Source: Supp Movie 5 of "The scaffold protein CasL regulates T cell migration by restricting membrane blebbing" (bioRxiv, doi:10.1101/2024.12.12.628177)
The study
The authors remove CasL (also called Hef1 or NEDD9), a signalling scaffold protein, from primary mouse CD4+ T cells and test what it does when activated cells migrate on surfaces coated with integrin ligands.

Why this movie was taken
It is part of a drug test. The T cells come from Cas9-expressing mice and carry a guide RNA against CasL (CRISPR knockout). They are on glass coated with ICAM-1, the ligand of the integrin LFA-1, and were filmed after treatment with 2.5 µM Y-27632, an inhibitor of the kinase ROCK commonly used to perturb actomyosin contractility. A companion movie shows a control cell (non-targeting guide RNA) given the same drug. Single panel, greyscale transmitted-light image with no fluorescent marker, 63x objective, 37 °C. One frame per second for 1 min (61 frames); the printed clock runs from 00:00 to 01:00 (min:s). Scale bar 10 µm.

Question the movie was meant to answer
With ROCK inhibited, what do the shape, the edge and the movement of a T cell lacking CasL look like over one minute on ICAM-1?

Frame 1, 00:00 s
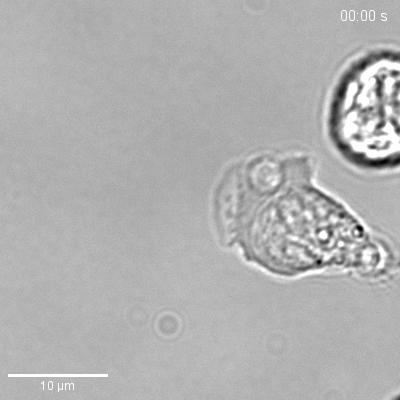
A mouse CD4+ T cell lacking CasL is gripping ICAM-1 and already has a clear front and back. Normally LFA-1 binds ICAM-1 and couples it to actin. Branched actin pushes a thin lamellipodium forward, while ROCK promotes myosin II contraction, which squeezes the cell body and pulls in the rear, the uropod. Cortical contraction also pressurises the cytoplasm, which can inflate rounded blebs instead of actin-filled sheets [PMC3989058]. CasL is a scaffold in the signalling downstream of integrins. With ROCK inhibited, presumably only partly at this dose, the movie asks whether a cell without CasL makes lamellipodia or blebs, and how it moves.

The cell is spread and polarised: a thin, organelle-free sheet a few micrometres deep fans out ahead of the grainy body, which probably holds the nucleus in its broad front half. Behind it, vesicles and granules crowd into a narrowing tail, so the drug has not abolished the uropod. The front is not one smooth fan: a squared-off flap projects from one flank, and a rounded structure 3–4 µm wide sits within the sheet. That could be a bleb, a folded ruffle or a large vesicle; its behaviour should help tell. The neighbouring cell is round and strongly refractile, so it is probably barely spread. Direction of travel, presumably lamellipodium first, cannot be judged from one frame.

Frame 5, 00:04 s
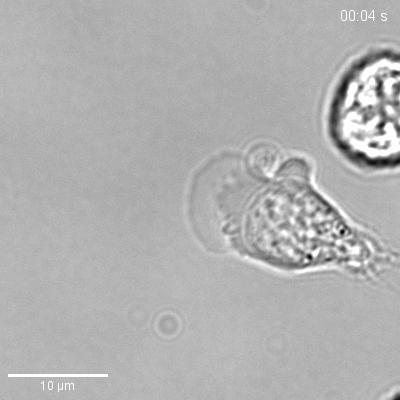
The cell is crawling lamellipodium-first, and its front advances faster than its body. The leading edge gains about 2.5 µm in 4 s at a steady rate, probably by Arp2/3-driven actin assembly. It opens into a broad, smooth, very thin fan, while a rough zone of small folds follows behind it.

The front of the cell body gains less than 1 µm, but granules at the tail move forward by 1–1.5 µm, so the rear is not stuck. Thin strands trail from it, probably retraction fibres still held by adhesions. With ROCK inhibited, enough residual contractility, or pull from the front, remains to bring the rear along.

Protrusion is uneven. Between 2 and 3 s the squared side flap rounds into a short, darker dome. Its smooth outline resembles a bleb, but its tip does not push out beyond the old flap, so it is more likely an existing sheet whose free corners let go and curled up. The round structure keeps its size but shifts about 1.5 µm outward and now juts past the margin, which argues against a simple ruffle; a bleb or an attached membrane-bound body fits better.

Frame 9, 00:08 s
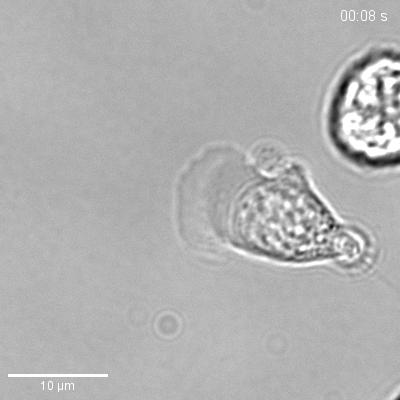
The cell now brings its rear up with its front: the lamellipodium slows to about 1.2 µm in 4 s, half its earlier pace, while the front of the body gains about as much and tail vesicles move forward 1.5 µm. Most of the trailing strands shorten by 7 s, leaving one fine fibre, and the tail rounds into a compact knob. Detachment of old LFA-1 adhesions followed by elastic recoil would explain this, probably helped by residual myosin contraction; the movie cannot separate the two.

The folds behind the leading edge flatten into a smooth step, so that zone was probably transient ruffling, while the margin becomes slightly scalloped, suggesting locally uneven actin growth. The side dome collapses to a small corner, so this protrusion has been withdrawn.

The round structure keeps its size but stays nearly fixed over the glass as the cell advances, so it slips rearward along the flank. Cortical flow carrying an attached bleb or outside body would fit; a loosely tethered body is equally possible.

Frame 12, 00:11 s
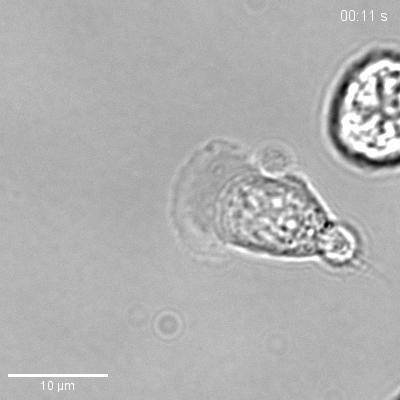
The cell now moves its bulk faster than its front. The cell body advances about 1.3 µm in 3 s and the tail about 1.1 µm, while the leading edge gains only about 0.5 µm, so the lamellipodium narrows. Slower net protrusion could mean slower actin assembly or faster retrograde flow; without an actin marker these look alike. Toward one side, the margin thickens into a small dark fold, probably a ruffle where new actin is lifting rather than gripping the ICAM-1.

At the rear, the tail knob rounds up further and a sharper neck sets it off from the body, while short fibres still trail behind it. Residual actomyosin tension at the neck is plausible, but a poorly adherent uropod rounding up would look similar.

The last corner of the side flap smooths away. The round structure slips about 0.5 µm rearward over the glass and its outline becomes clearer, yet it still touches the flank. Rearward cortical transport therefore fits better than a body fixed to the glass.

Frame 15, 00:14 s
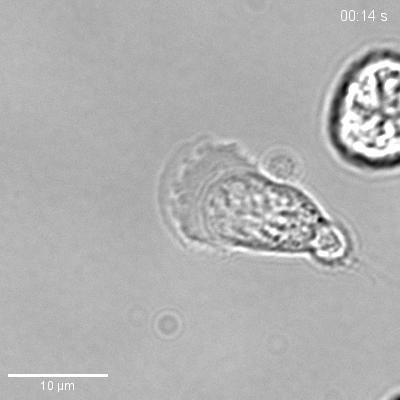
The CasL-deficient cell speeds up protrusion again: its leading edge gains about 1.2 µm in 3 s, roughly 0.3 µm in each of the first two seconds and most in the last, against 0.15 µm per second before. Folds first thicken along the margin, then a smooth, thin rim 1–2 µm wide pushes out beyond them, leaving a scalloped ridge close to where the edge had been. Probably the older sheet buckled or lifted, then fresh actin assembly built a new lamellipodium from its base. A similar fan-and-fold pattern appeared at 4 s, so the front may cycle through protrusion and ruffling, though two rounds cannot establish a rhythm.

The body front advances about 1.5 µm and the tail 1.1 µm, so the rear still follows under ROCK inhibition. The neck and trailing fibres persist.

The round structure slips another 0.8 µm rearward over the glass, while the dent it made in the flank flattens and the cell outline runs unbroken beneath it. That favours an attached outside body over a bleb.

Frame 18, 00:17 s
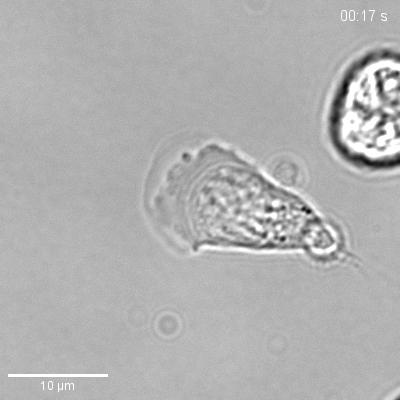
The CasL-deficient cell keeps crawling steadily, its front and body now nearly in step: the leading edge gains about 1.5 µm in 3 s, the body front about 1.3 µm and the tail a little under 1 µm. The smooth new rim broadens, especially toward the flank carrying the round body. Behind it, the scalloped ridge breaks into separate folds, one ending in a dense dot that barely moves over the glass. This supports renewed protrusion past an older, buckled sheet rather than unfolding of that sheet.

On the opposite flank, the frayed margin clears and the cell edge straightens from the tail to a sharp corner. That corner stays almost fixed, slipping back by about 0.5 µm or less, while the cell passes it. Probably it is a remaining adhesion with a taut, actin-rich edge behind it; a folded corner of lamellipodium is also possible.

The round body slides another 1 µm rearward along an unbroken flank, strengthening the attached-body reading.

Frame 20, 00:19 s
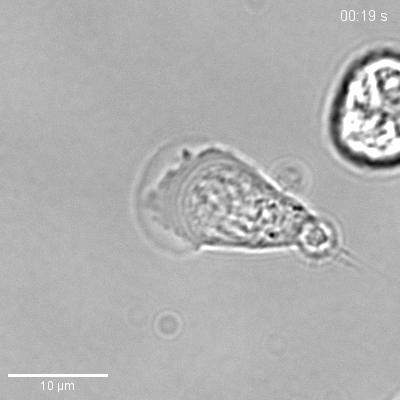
The CasL-deficient cell keeps gliding with front and rear coupled: in 2 s the leading edge and the body front each gain about 1 µm and the tail about 0.7 µm. Its smooth rim widens to about 2 µm on the straight-edged flank, where it rounds out ahead of the sharp corner, while the folds behind it gather into a ragged line. The dense dot and the corner barely move over the glass. Probably new actin extends the sheet past sites still held to ICAM-1, although locally matched retrograde flow could also keep a fold in place.

At the rear, the knob becomes nearly spherical behind a tight neck, and two fine fibres still trail from it. Rounding continues while the knob is carried forward, so a weakly adherent uropod under residual cortical tension fits.

The round body slips another 0.5 µm rearward and blurs as it leaves focus. It has probably shifted in height, which argues against its being fixed to the glass.

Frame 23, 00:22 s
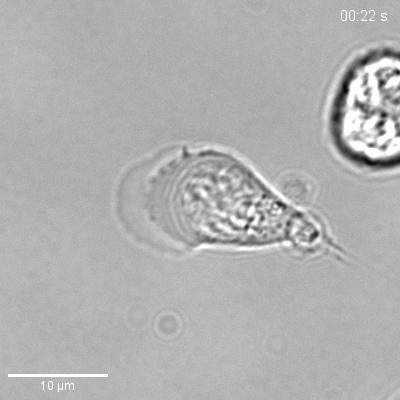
The CasL-deficient cell speeds up at its front: the lamellipodium gains about 1.9 µm in 3 s at a fairly steady pace, while the body front and tail each gain about 1.1 µm. The thin sheet therefore widens to roughly 3 µm and bows forward in the middle. The ragged line of folds and the dense dot, now a small spike at the flank, stay almost fixed over the glass. The gain comes from new sheet ahead of them, which strengthens the case for fresh actin assembly over unfolding of old membrane.

On the straight flank, the sharp corner loses its dark tip and moves forward about 0.5 µm, so that site has probably released or slid.

At the rear, the knob stops rounding and tapers toward two clearer, slightly longer fibres. Drag from these tethers would fit, so passive pull as well as cortical tension probably shapes the uropod. The round body slides another 1 µm or so rearward along the flank, still out of focus.

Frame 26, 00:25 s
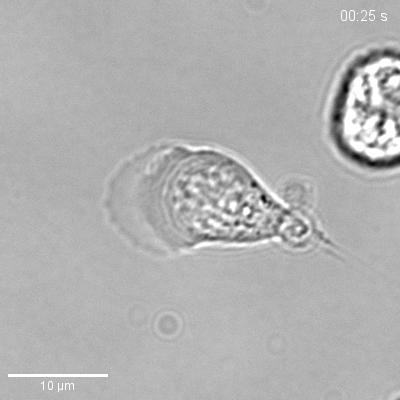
The CasL-deficient cell slips back into its slower, ruffling phase at the front while its rear keeps coming. The leading edge gains about 1.2 µm in 3 s, but most of that comes in the first two seconds and little in the last, and its smooth margin turns scalloped. Body and tail each advance about 0.9 µm, so protrusion probably becomes uneven without halting the cell. This resembles the 8–11 s slowdown and modestly strengthens the protrusion–ruffling cycle idea.

The ragged folds flatten into the step ahead of the body, and the flank spike leans over and merges with the cell edge. These were probably temporary buckles, although contacts that last only seconds would also vanish. The opposite corner now moves forward about 1 µm, supporting release or sliding.

At the tail, the fibres lengthen as the knob moves away while their far ends barely shift, as expected of tethers anchored to ICAM-1. Beside the neck, the round body's rearward slip slows to about 0.5 µm in 3 s, roughly half its earlier pace.

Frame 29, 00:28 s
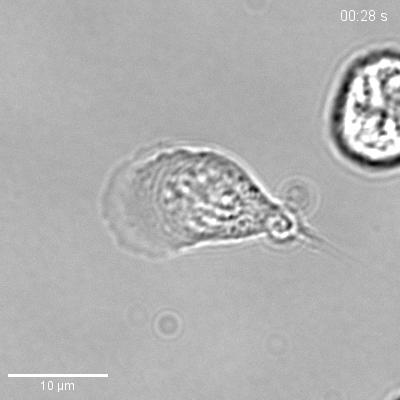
The CasL-deficient cell lets its rear catch up while its front stalls. The leading edge holds for about two seconds and gains only 0.3 µm by the end, but the body front and flank granules advance about 1 µm and the tail knob a steady 1.5 µm. The cell therefore shortens, showing that rear movement does not require simultaneous protrusion. Residual contractility or release of stored tension could drive it under partial ROCK inhibition. This second slow phase strengthens the idea of a protrusion–ruffling cycle.

The thicker, textured zone spreads into the thin sheet, narrowing its rim, and the former folds become a scalloped ridge along the flank. Probably older lamellipodium is filling and crumpling faster than actin extends the margin. The opposite flank's corner slides forward about 1.3 µm, so it no longer acts as a firm anchor.

The fibres' visible ends seem to creep forward, suggesting partial release, though they are faint. The round body stays put as the knob passes, as if being left behind.

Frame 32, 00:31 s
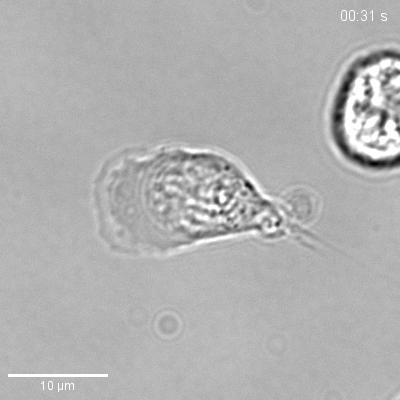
The CasL-deficient cell restarts protrusion after its stall, though weakly. The leading edge creeps about 0.8 µm in 3 s, while the body front gains about 1.3 µm and the tail about 1 µm. New thin sheet appears chiefly on the flank of the round body, turning the bowed front blunt and squared. A smooth rim about 1.5 µm wide now lies ahead of a ragged ridge, as at 14 s, which supports fresh actin assembly beyond older, crumpled lamellipodium. Two small round spots in the sheet could be vesicles, perhaps macropinosomes, or small folds.

At the rear, the knob shrinks and loses its round outline while its two fibres separate more clearly, so uropod material may be drawn forward or spread out. The straight flank stays taut as its front corner slides forward.

The round body is not simply being left behind: it shifts about 1 µm rearward and toward the trailing fibres, so it is probably still tethered to the tail, although free drift is possible.

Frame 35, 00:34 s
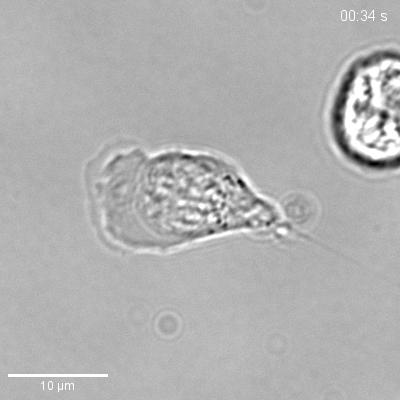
The CasL-deficient cell lets go of one of its two rear tethers while it keeps crawling. Between 32 and 34 s the shorter, thicker fibre shrinks to a bright bead at the tail tip, leaving one long fine fibre whose far end stays put on the ICAM-1. Adhesion failure followed by elastic recoil fits best, though active retraction is possible. The uropod knob merges into a tapered tail as its vesicles move forward about 1 µm.

Leading edge and body front each gain about 1 µm, so protrusion remains modest. Thin sheet extends mainly on the round body's flank, while the ridge behind it sharpens into a hooked fold beside a notch. Probably new actin is advancing past a buckled lamellipodium there. The opposite flank's bend stops sliding, as if gripping again.

The two sheet spots are no longer distinct, which weakens the macropinosome idea. The round body barely moves, so the released fibre was probably not its tether.

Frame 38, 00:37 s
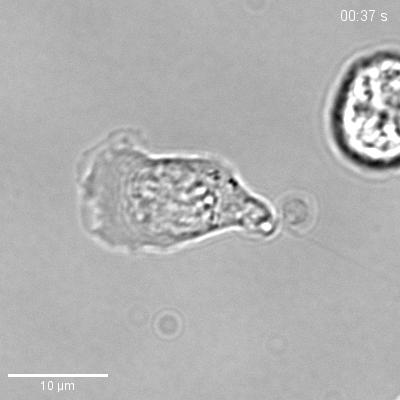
The CasL-deficient cell draws in its tail while its front moves from smooth protrusion to ruffling. The bead left by the released fibre moves forward steadily, about 1.5 µm in 3 s, into the tail tip, which rounds into a compact knob behind a neck. The uropod had therefore tapered only briefly. Its recovery after tether release fits relief of drag plus residual cortical tension, though ROCK-independent contraction could also contribute. One faint fibre remains on the ICAM-1.

The leading edge gains only about 0.8 µm while textured sheet advances behind it, narrowing the smooth rim and leaving the margin ragged. This third shift to ruffling supports recurrent protrusion, but not a fixed period. On the round body's original flank, the hooked fold is lost as a thin lobe bulges sideways, containing a dark spot; local actin growth or a lifting ruffle could explain it. The sharp step at the body's front softens into shallow ripples.

The round body barely moves as the tail pulls away, so any attachment to it must be slack or lost.

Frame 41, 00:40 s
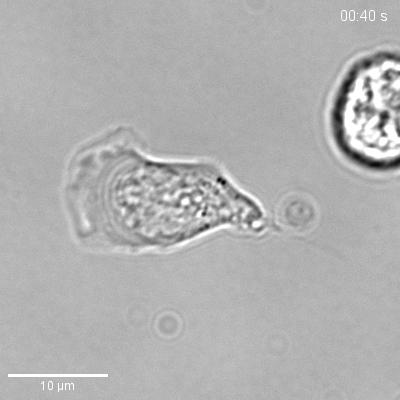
The CasL-deficient cell enters another protrusive phase, and its front half now outpaces its rear. The leading edge gains about 1.4 µm in 3 s, little in the first second and then roughly 0.55 µm per second. A smooth rim re-forms ahead of a ragged ridge that stays near the former margin, again supporting fresh actin assembly past buckled sheet. The body front gains about 1.7 µm and the tail about 1 µm, so the cell stretches slightly. The front of the body rounds up into a smooth arc, probably a steeper thickness step, though optical fringes exaggerate it.

The side lobe loses its dark spot and flattens into a thin, pointed corner that holds its place on the ICAM-1, so local spreading fits better than a lifting ruffle.

At the rear, the knob narrows into a taper again. The last fibre's visible end recedes about 2 µm, mostly by 38 s, and the fibre now looks bent, suggesting lost tension or partial release. The round body stays put as the tail withdraws.

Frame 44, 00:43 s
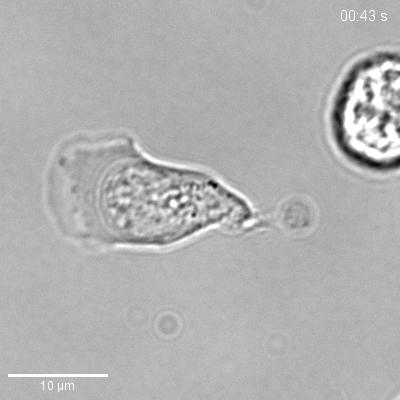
The CasL-deficient cell keeps its protrusive phase going, and its thin sheet widens because the front outruns everything behind it. The leading edge gains about 1.8 µm in 3 s at an even 0.6 µm per second, while the body front, central vesicles and tail each move about 1.1 µm. As the sheet grows, its ragged ridge fades to small spots and faint ripples. Probably the old buckles flatten as actin assembly carries the margin past them, so ruffles here are transient.

On the round body's original flank, the pointed corner draws in about 1 µm, so it was only briefly held. The thin skirt behind it clears, leaving a concave, sharply bounded side. Tension along the edge would explain that shape and implies the cortex still bears load under ROCK inhibition.

The tail slims, and short strands fan out behind it toward the nearly stationary round body. These are probably new retraction fibres; whether they attach to that body is unclear. The long fibre is no longer distinct.

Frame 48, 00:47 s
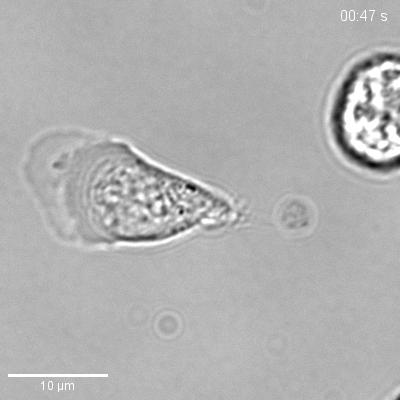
The CasL-deficient cell speeds up at both ends, and its protrusion becomes lopsided. Over 4 s the leading edge gains about 2.3 µm on the round body's original flank, but less than 1 µm on the opposite one, so the blunt front becomes a slanted lobe. A local bias in actin assembly or in grip on ICAM-1 could produce this, and the cell may be starting to turn. A dark spot in the sheet stays nearly fixed over the glass and lengthens into a streak as the margin passes it, probably a fold or an adhesion-linked site.

The tail moves forward about 2 µm while the body front gains just over 1 µm, so the body compacts. As the front corner on that flank slides forward about 1.5 µm, the concave side straightens and the cell becomes a wedge. Residual contraction or elastic recoil would fit both changes.

Behind the tail, fine strands lengthen toward the stationary round body. One seems to reach it, but if attached, it is not visibly pulling the body along.

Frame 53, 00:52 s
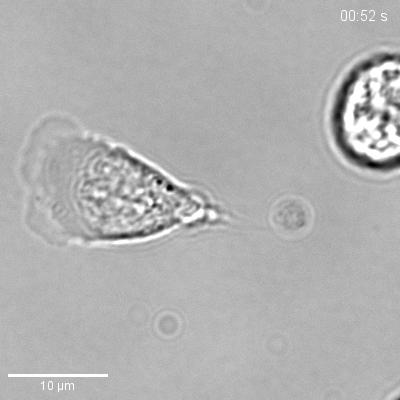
The CasL-deficient cell shifts its forward protrusion to the flank that lagged and broadens into a two-lobed front. That flank gains about 1.8 µm in 5 s. The lobe on the round body's original flank edges forward about 0.4 µm, then stalls, yet keeps spreading sideways by about 1.5 µm. A shallow notch divides the lobes, suggesting that actin assembly or grip on ICAM-1 varies locally; the catch-up weakens the idea of a sustained turn.

Behind the leading lobe, thicker sheet advances and narrows the smooth rim. The dark spot stays nearly fixed over the glass and fades as this zone reaches it, which suits a transient fold or short-lived contact.

Tail granules move forward about 2.2 µm against 1.5 µm for the body front, so the body shortens further. A small knob pinches off behind a neck, consistent with residual tension or fibre drag. The round body shifts perhaps 0.3 µm toward the tail, a weak hint that the strand near it is a tether.

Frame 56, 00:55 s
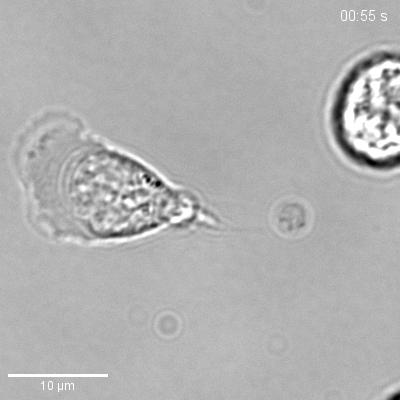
The CasL-deficient cell shifts its protrusion back to the lobe that led before. That lobe gains about 0.8 µm in 3 s at a steady pace and spreads slightly sideways, while the lobe that had just caught up stalls, slips back perhaps 0.2–0.3 µm and crumples into a thicker, ragged edge. The two lobes probably alternate between actin-driven extension and ruffling, rather than the whole front cycling together. The tail-flank granules also shift slightly toward the leading side, so the possible turn I discounted at 52 s is open again.

A row of small dark spots appears by 54 s behind the leading lobe's smooth rim, probably new folds, though vesicles cannot be excluded.

The body front advances about 1.3 µm and rounds into a steeper arc; the tail-flank granules move as far, so body and rear remain coupled under partial ROCK inhibition. The small tail knob draws out into a taper along its fibre, which suits drag from a tether. The round body does not follow, weakening the hint that the strand pulls it.

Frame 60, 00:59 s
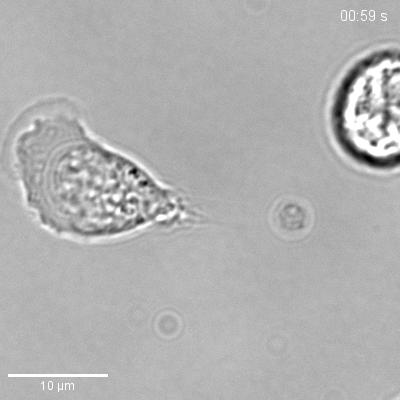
The CasL-deficient cell commits its front to the lobe on the round body's original flank and withdraws the other, so it now steers as well as crawls. The leading lobe gains about 1.2 µm in 4 s at a steady 0.3 µm per second, with a smooth thin rim; its foremost stretch leaves the field near 58 s, so the later pace is read from the part still in view. The opposite lobe draws back about 1.2 µm by 57 s, and its outer corner about 2 µm by 59 s, becoming scalloped, while the margin between them barely moves. This strengthens the turn reading. Actin assembly probably persists on one side while ICAM-1 grip fails or edge tension wins on the other.

Inside the leading lobe, the row of dark spots gives way to a sharp, ragged ridge that advances over the thin sheet. This favours folds over vesicles, although a slight focus change could sharpen the ridge.

The body front and flank granules advance about 1.6 µm, and the tail at least 1.3 µm. The tail taper frays into several fine strands, consistent with multiple small adhesions resisting retraction. The round body stays put, so any tether is not pulling it.

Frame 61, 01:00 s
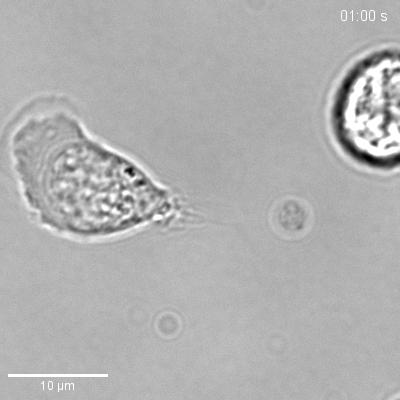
The CasL-deficient cell ends the minute still crawling, with front and rear coupled. In this last second the part of the leading lobe still in view gains about 0.3 µm, while the body front and flank granules advance about 0.5 µm and the tail slightly less. The ragged ridge moves forward and loses its sharpest tip, so that point was a fleeting fold. The opposite lobe's corner holds instead of withdrawing further, so the turn remains provisional. Behind the tail, fine strands stay spread over the ICAM-1 as the cell draws away, as expected of adhesive tethers, and the round body stays put.

From start to finish, the body has travelled about 21 µm. With ROCK inhibited, this cell has stayed polarised and motile, with a thin front that repeatedly extends and ruffles and a rear that keeps releasing. No smooth, rounded bulge has popped out within a second or two, so no clear bleb has formed; its protrusions look actin-driven rather than pressure-driven, though no actin marker confirms that. Residual contractility, front pull and elastic recoil could all contribute to rear movement. Which features depend on CasL loss needs the drug-treated control and more cells.

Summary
A T cell crawls by coupling three processes: actin assembly pushes a thin lamellipodium forward, LFA-1 grips ICAM-1, and the rear must let go. ROCK-driven myosin contraction normally helps that last step; it also builds the pressure that inflates blebs [PMC3989058]. This CasL-deficient, Y-27632-treated cell was polarised from the start and travelled about 21 µm in a minute. Its body averaged 0.36 µm/s, ranging from about 0.25 to 0.55 µm/s and fastest near 11–15 and 36–38 s. Its edge moved by thin sheet, with no clear bleb. Smooth sheet extended at 0–4, 14–22 and 39–43 s; the front slowed, thickened or ruffled at about 8–11, 25–30 and 35–37 s. New sheet passed old folds that stayed nearly fixed over the glass, which suits fresh actin assembly better than unfolding. The rear kept up: it shortened its trailing fibres by 7 s, lost one tether at 32–34 s, and left fine strands from 43 s onward. From 47 s the front split into two alternating lobes. By 59 s one led while the other withdrew, giving a provisional turn.

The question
Answered for this one cell. With ROCK inhibited it stays wedge-shaped, with a broad thin front, a granular body and a tapering rear (0, 17, 31, 43 and 60 s). Its edge alternates between a smooth rim (17, 43 s) and scalloped or ruffled sheet (31, 60 s). It crawls about one body length, with front and rear coupled and no long, stuck tail. The only bleb-like shape is a side flap that rounds into a dome at 3 s without pushing outward. Companion movies give a limited comparison. The drug-treated control cell also crawls with a thin, ruffling sheet and no clear bleb, covering about 14 µm. An undrugged CasL-null cell, from a germline knockout, instead throws out rounded bulges, one within a second at 43 s, behind which it drags a long narrow tail. In nocodazole-treated T cells too, ROCK inhibition stops blebbing and restores lamellipodia [PMC2808253]. Together these suggest that blebbing without CasL needs ROCK activity, but one cell per condition, no pre-drug frames and no actin, myosin or adhesion marker cannot establish it. The nearby cell stays rounded and barely moves.

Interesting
The front's two lobes take turns extending and ruffling (47–59 s). They may compete for actin regulators or differ in ICAM-1 grip. The exchange is clear, but its cause and regularity are uncertain. Kymographs along the whole edge, with Lifeact and an LFA-1 label, would test this.

The tail advances about 1.5 µm while the front stalls (25–28 s). Residual contraction or elastic recoil could drive it. I am confident of the movement, not the mechanism. A dose series of Y-27632, a direct myosin II inhibitor and traction force microscopy could separate them.

A round body moves rearward along the flank from about 4 s, roughly 6 µm net over the glass by 31 s, and the cell then leaves it behind. It could be debris or a cell fragment carried by cortical flow. I am fairly sure it lies outside the cell, less sure what moved it. Coated beads, a membrane dye and an actin-flow marker would help.

